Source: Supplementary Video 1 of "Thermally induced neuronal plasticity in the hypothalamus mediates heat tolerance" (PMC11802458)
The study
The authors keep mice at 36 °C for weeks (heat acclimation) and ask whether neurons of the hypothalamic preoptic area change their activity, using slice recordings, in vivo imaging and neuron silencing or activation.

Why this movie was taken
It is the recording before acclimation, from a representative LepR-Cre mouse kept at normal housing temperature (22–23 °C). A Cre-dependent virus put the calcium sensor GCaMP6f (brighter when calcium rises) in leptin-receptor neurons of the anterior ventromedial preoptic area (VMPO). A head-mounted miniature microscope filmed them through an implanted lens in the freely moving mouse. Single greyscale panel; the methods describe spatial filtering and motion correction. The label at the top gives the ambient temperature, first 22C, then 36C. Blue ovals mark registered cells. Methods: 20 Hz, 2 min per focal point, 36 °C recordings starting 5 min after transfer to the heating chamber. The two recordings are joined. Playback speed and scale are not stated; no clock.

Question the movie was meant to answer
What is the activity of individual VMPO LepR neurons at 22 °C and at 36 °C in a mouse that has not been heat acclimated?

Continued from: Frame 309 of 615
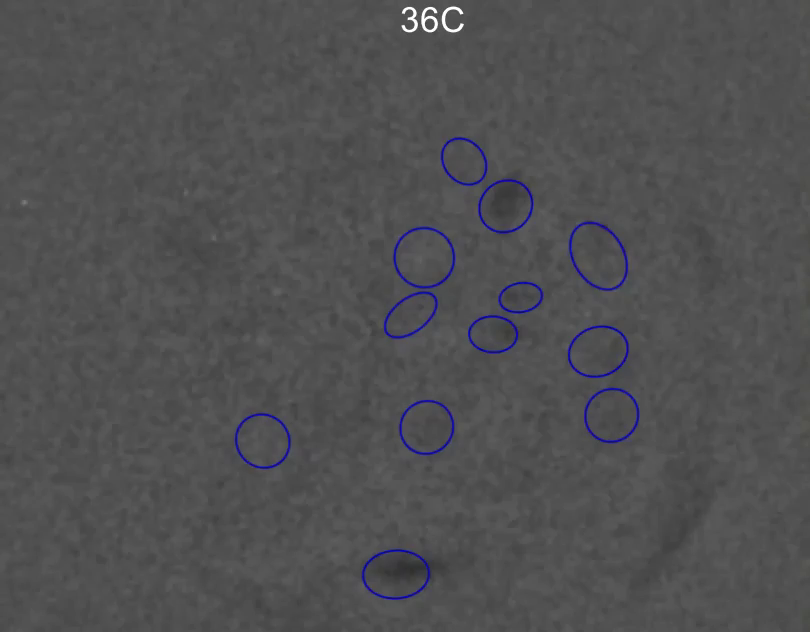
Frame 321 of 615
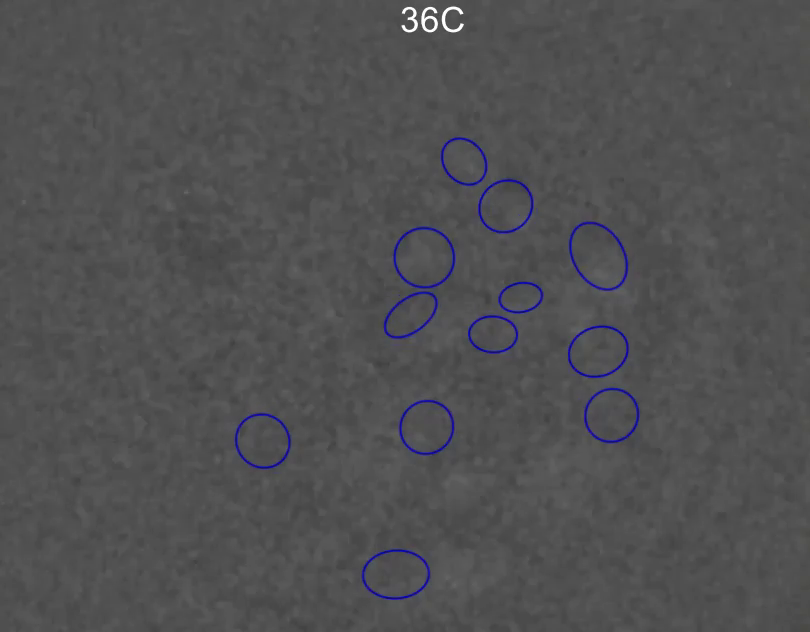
The VMPO LepR neurons return toward their reference level at 36 °C without firing as a group. The lower small oval's shading fades first, then the lowermost neuron's dark patch, while the formerly darkest cell lightens gradually until it nearly matches the background. None of them overshoots as a spike-driven calcium transient would.

The curved band, probably not neuronal, fades over the same stretch, and the opening of the 22 °C recording showed the same recovery in the lowermost neuron, the darkest neuron and the band. Settling at the start of a recording is therefore the likeliest common cause. A gradual calcium recovery could still contribute, since the cells do not fade in step.

The large round neuron brightens faintly late on and has mostly faded by the end. The glow stays within its outline without a dark partner, so a small transient from a few spikes is possible, but faint diffuse lightening in nearby unregistered tissue makes it unsafe to call a heat response.

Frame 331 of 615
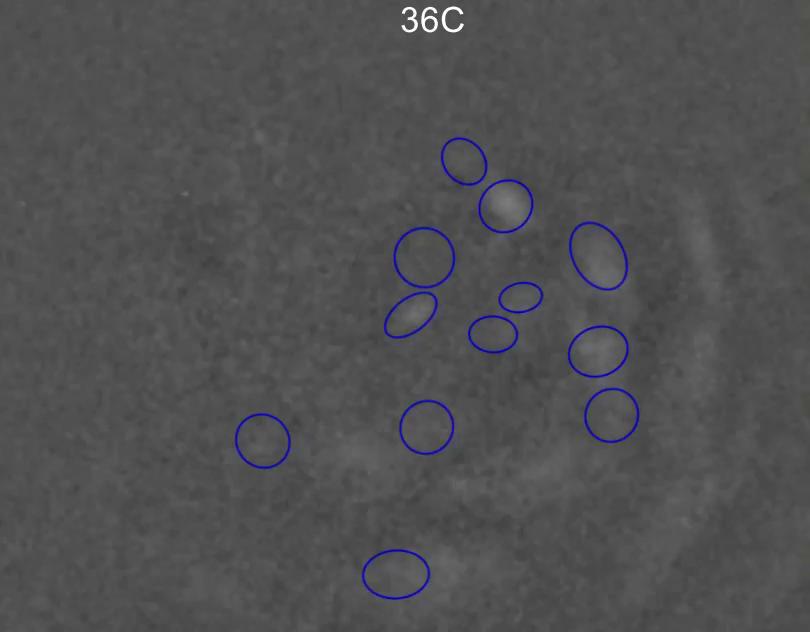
Several VMPO LepR neurons now brighten together at 36 °C, the first group calcium rise in this movie. The tall oval, the larger oval below it and the round neuron second from the top start to lighten first. The slanted, elongated neuron then jumps almost to its full brightness within about two frames, while the round neuron climbs more slowly. The upper small oval and the round cell below the larger oval lighten weakly. The glow fills much of each main cell body without the dark partner that sideways movement produced before, so spiking with calcium entry is a reasonable explanation. Shared warm-driven excitation, probably relayed through the parabrachial nucleus, could recruit them; as heating began minutes earlier, this would be a burst during heat exposure, not its onset.

The curved band and diffuse tissue patches brighten at the same time, so a focus shift or scattered light from active tissue may add to the signal. It is unlikely to be all of it: at 22 °C the band swung at least as widely, and the brain moved more, without these cells lighting up as a group. Not every cell follows, since the lower small oval, the outlying neuron and the lowermost neuron stay near background. This selectivity favours real activity in a heat-responsive subset.

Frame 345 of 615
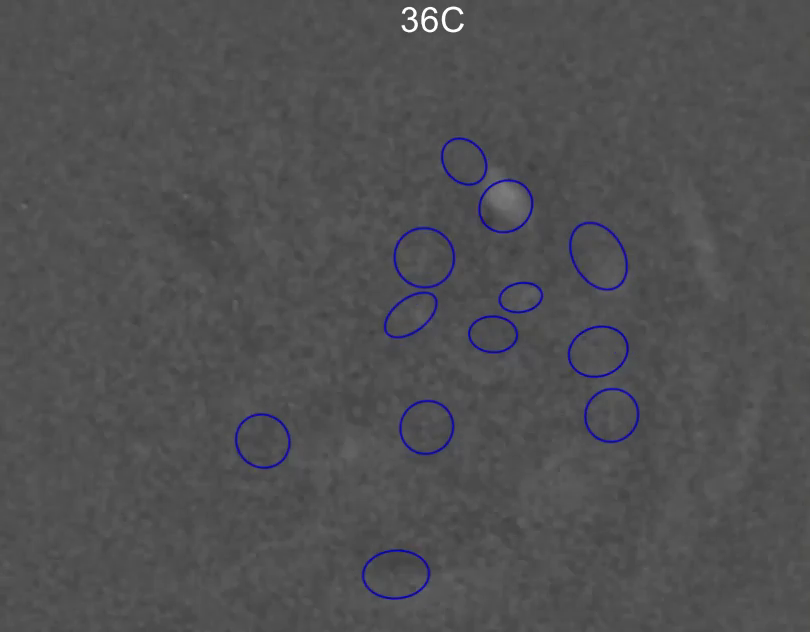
The group calcium rise at 36 °C grows before it collapses. The topmost neuron, the upper small oval, the large round neuron and the round cell below the larger oval join the four cells already bright, so eight of the 12 registered neurons are lit near the middle of the interval. They peak in sequence: the tall, larger and elongated cells early, the upper small oval next, the large round neuron later, and the round neuron second from the top last. Staggered recruitment fits spiking cells with calcium entry, each summing a shared drive in its own way, better than one focus shift moving all of them at once.

Displacement adds to the contrast: light spills past the second-from-top neuron's upper edge and its lower side darkens. Over the last frames the topmost, tall, larger oval and large round neurons drop almost to background together, just after the curved band fades. That abrupt, shared loss is more than calcium clearance should do alone, so a change of focus or alignment probably contributes.

The second-from-top neuron loses only part of its glow and ends as the brightest cell, so its spiking probably outlasts the group's. The lower small oval, the outlying neuron and the lowermost neuron never clearly join, so warmth, if it is the drive, does not recruit every LepR cell.

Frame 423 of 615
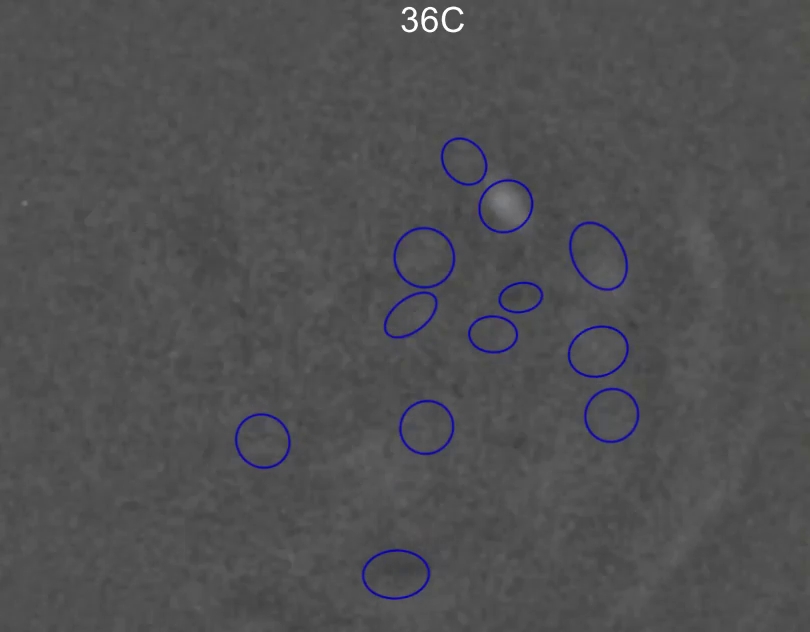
The VMPO LepR neurons flare twice more as a group at 36 °C, and the round neuron second from the top then starts a second calcium rise. First, the large round, elongated, tall and upper small oval neurons regain much of the brightness they had just lost, which confirms that a brief displacement or focus change hid part of it. All then fade, the second-from-top neuron slowest, as expected while calcium is cleared.

Near frame 377 the elongated, tall, larger oval and topmost neurons brighten for only a few frames, together with the second-from-top cell. Over roughly frames 409 to 419 the same set brightens again for longer, and the outlying neuron gives its own short flash. Only as these cells fade does the second-from-top neuron climb strongly. Cells that fall while a neighbour rises cannot all be following one focus shift, so at least two groups of neurons probably fire on different schedules.

The curved band also fades and reappears, and light still spills past the second-from-top cell's upper edge, so movement or focus probably adds to these changes. The upper small oval and the lowermost neuron end slightly dim. Recurrent short bursts favour intermittent shared drive, but whether warmth itself supplies it remains open.

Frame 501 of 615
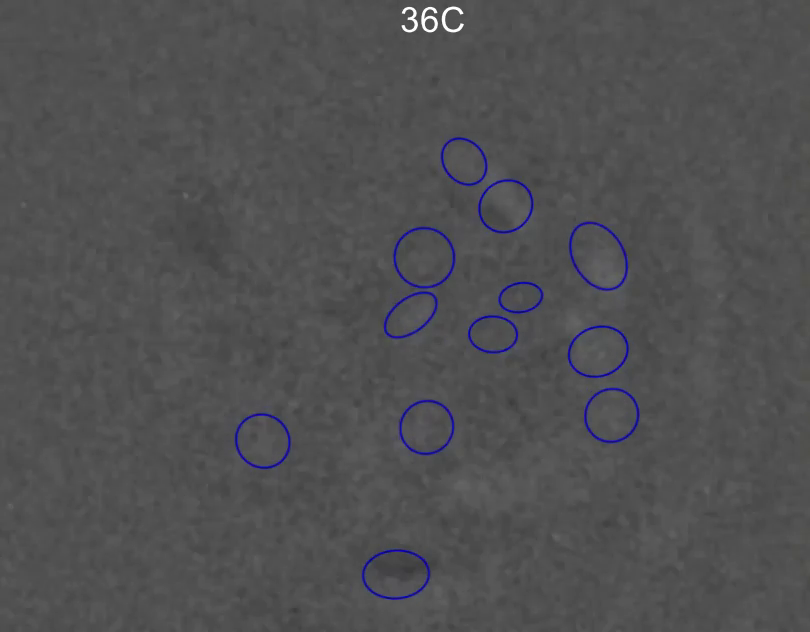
The round VMPO LepR neuron second from the top of the cluster completes its second calcium rise at 36 °C, and other cells join its peak. Early in the interval the elongated, larger oval, tall, large round and upper small oval neurons brighten around the round cell, alongside the curved band. They are near background again by about frame 451, while the round neuron still glows. It then fades over the next twenty frames to a faint, one-sided patch with a darker lower edge. Its spiking has probably tapered off, letting pumps and exchangers clear calcium while GCaMP6f unbinds it. A focus shift may inflate the shared peak, but the round neuron still glows after the band has gone, which strengthens the case for real activity.

A quiet stretch follows in which no registered neuron rises clearly, although the tall oval stays faintly light. In the last few frames the tall, larger oval and elongated neurons brighten again, weakly and together, as the lowermost neuron's upper part darkens and the band faintly returns. Movement could darken the lowermost cell. The return of the same trio that led the earlier bursts favours another shared input to a subset, so heat exposure accompanies repeated short bursts separated by quiet, not steady recruitment of the group.

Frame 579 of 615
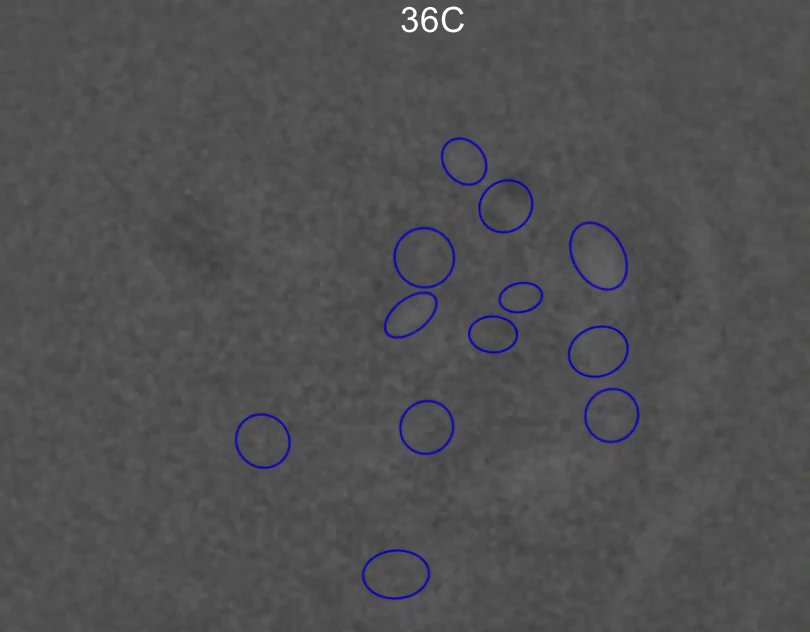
The round VMPO LepR neuron second from the top of the cluster gives a smaller third calcium rise at 36 °C, about half the height of its last peak, then falls quiet. As before, it rises while the topmost, tall and larger oval neurons are ending their own short flare, so it lags that group. Its glow is largely gone by midway, as expected if a brief run of spikes ended and calcium was cleared. It then sinks below its reference level, close to where it usually sat at 22 °C, so heat does not hold this cell continuously active. A dark upper edge replaces the earlier dark lower one, so displacement also contributes to its dimming.

The population is quiet through most of the rest of the interval. The tall oval stays only slightly light, and the lowermost neuron's dark part fades early without overshoot. At the very end the tall oval and elongated neurons brighten within two frames, with weaker lightening of the larger oval and topmost cells. The curved band returns faintly, so focus may add to it, but the same cells led the earlier bursts and a renewed spike volley is the likelier reading.

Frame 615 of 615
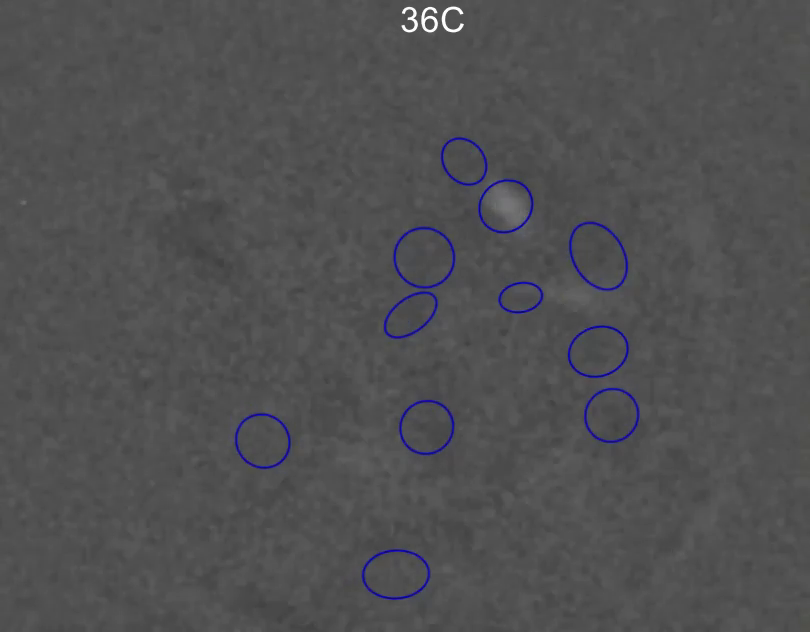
The VMPO LepR neurons end the 36 °C recording in another group calcium rise. The topmost, elongated, tall and larger oval neurons and the round cell below the larger oval jump to bright within about four frames, and the lowest round cell of the cluster joins weakly. The round neuron second from the top is still only returning to its reference level at that moment. It then climbs to its full brightness over the next dozen frames and keeps glowing after the others fade. The large round and upper small oval neurons peak later and more weakly, and the outlying neuron flashes once on its own.

The curved band and diffuse tissue brighten too, so focus may inflate these signals. It cannot explain cells that rise and fall at different times, nor a second-from-top neuron that still glows when the band has nearly gone. A renewed shared drive with calcium entry is likelier, in a fast group that fires first and a slower, longer-lasting cell.

In this unacclimated mouse, then, 36 °C accompanies repeated, short group bursts in about two thirds of the registered neurons, separated by quiet. That is intermittent recruitment, not sustained firing. Whether warmth itself triggers each burst remains unproven, because behaviour could drive them too.

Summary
VMPO LepR neurons belong to the preoptic circuit that balances heat loss and production. In other work, skin warmth reaches the preoptic area through the parabrachial nucleus, which contains warm-activated neurons that project there (PMC7935488), and preoptic LepR neurons are stimulated by warm surroundings (PMC5953538). Spiking admits calcium, which GCaMP6f reports.

At 22 °C (frames 1–307) the population was mostly quiet. The round neuron second from the top of the cluster was usually dark, with weak rises near frames 187 and 211–223. An outlying neuron flashed briefly near 17 and 171. Brain movement caused many apparent changes, especially at frames 207–247.

At 36 °C (from frame 309) several neurons brightened together, faded and brightened again: near 327–343, briefly at 377, 409–437, weakly at 499–507, and 579–597. The topmost, tall oval, larger oval and elongated neurons usually rose first. The second-from-top neuron often rose later and outlasted them, then fell to its usual 22 °C level by 561. The dimness in the first frames of both recordings is probably settling. Missing clock and playback speed prevent timing in seconds.

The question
The movie answers it for this mouse. At 22 °C there is no group event, only sparse rises in single cells. At 36 °C about eight of the 12 registered neurons show repeated calcium rises (331–341, 411–437, 581–597), with quiet between them. The lower small oval, the lowest round cell of the cluster, the outlying and the lowermost neurons change little or on their own. So acute heat accompanies intermittent, not sustained, recruitment. In the companion recording of the same mouse after acclimation, most outlined cells stay raised through the 36 °C stretch.

The comparison is fair in one respect: averaged over both recordings the field is flat, so they share one reference. Two limits remain. Some unregistered tissue also steps between the recordings, so small steady offsets could be alignment or illumination; the bursts within the heat recording are not explained that way. The companion legend describes outlined cells that had already responded to heat, so this set may favour responders. The lower small oval's outline disappears from frame 611, but the cell stays near its reference level. One mouse and one temperature order cannot prove that warmth causes the bursts.

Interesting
1. A fast set (topmost, tall, larger oval, elongated) often leads, and the second-from-top neuron tends to follow and last longer (411–423, 499–509, 579–593). They may receive the same input with different excitability, or the first may help excite the second. My confidence in different timing is good, in any connection low. Paired recordings in slices, or activating one set while imaging the other, would test it.

2. The group bursts coincide with brightening of a curved band and diffuse tissue. Focus or scattered light may inflate them, but at 22 °C the band swung widely and the brain moved more without recruiting these cells, and cells differ in timing. I am fairly confident that real activity is included. A calcium-insensitive red fluorophore imaged with GCaMP, alongside behavioural video, would separate these.

3. Strong displacement streaks are common at 22 °C (207, 241) and weaker at 36 °C. The mouse may move less in heat, perhaps limiting heat production. My confidence is low, because alignment could also differ. Head accelerometry and core temperature measurements, with temperature order reversed, would test it.

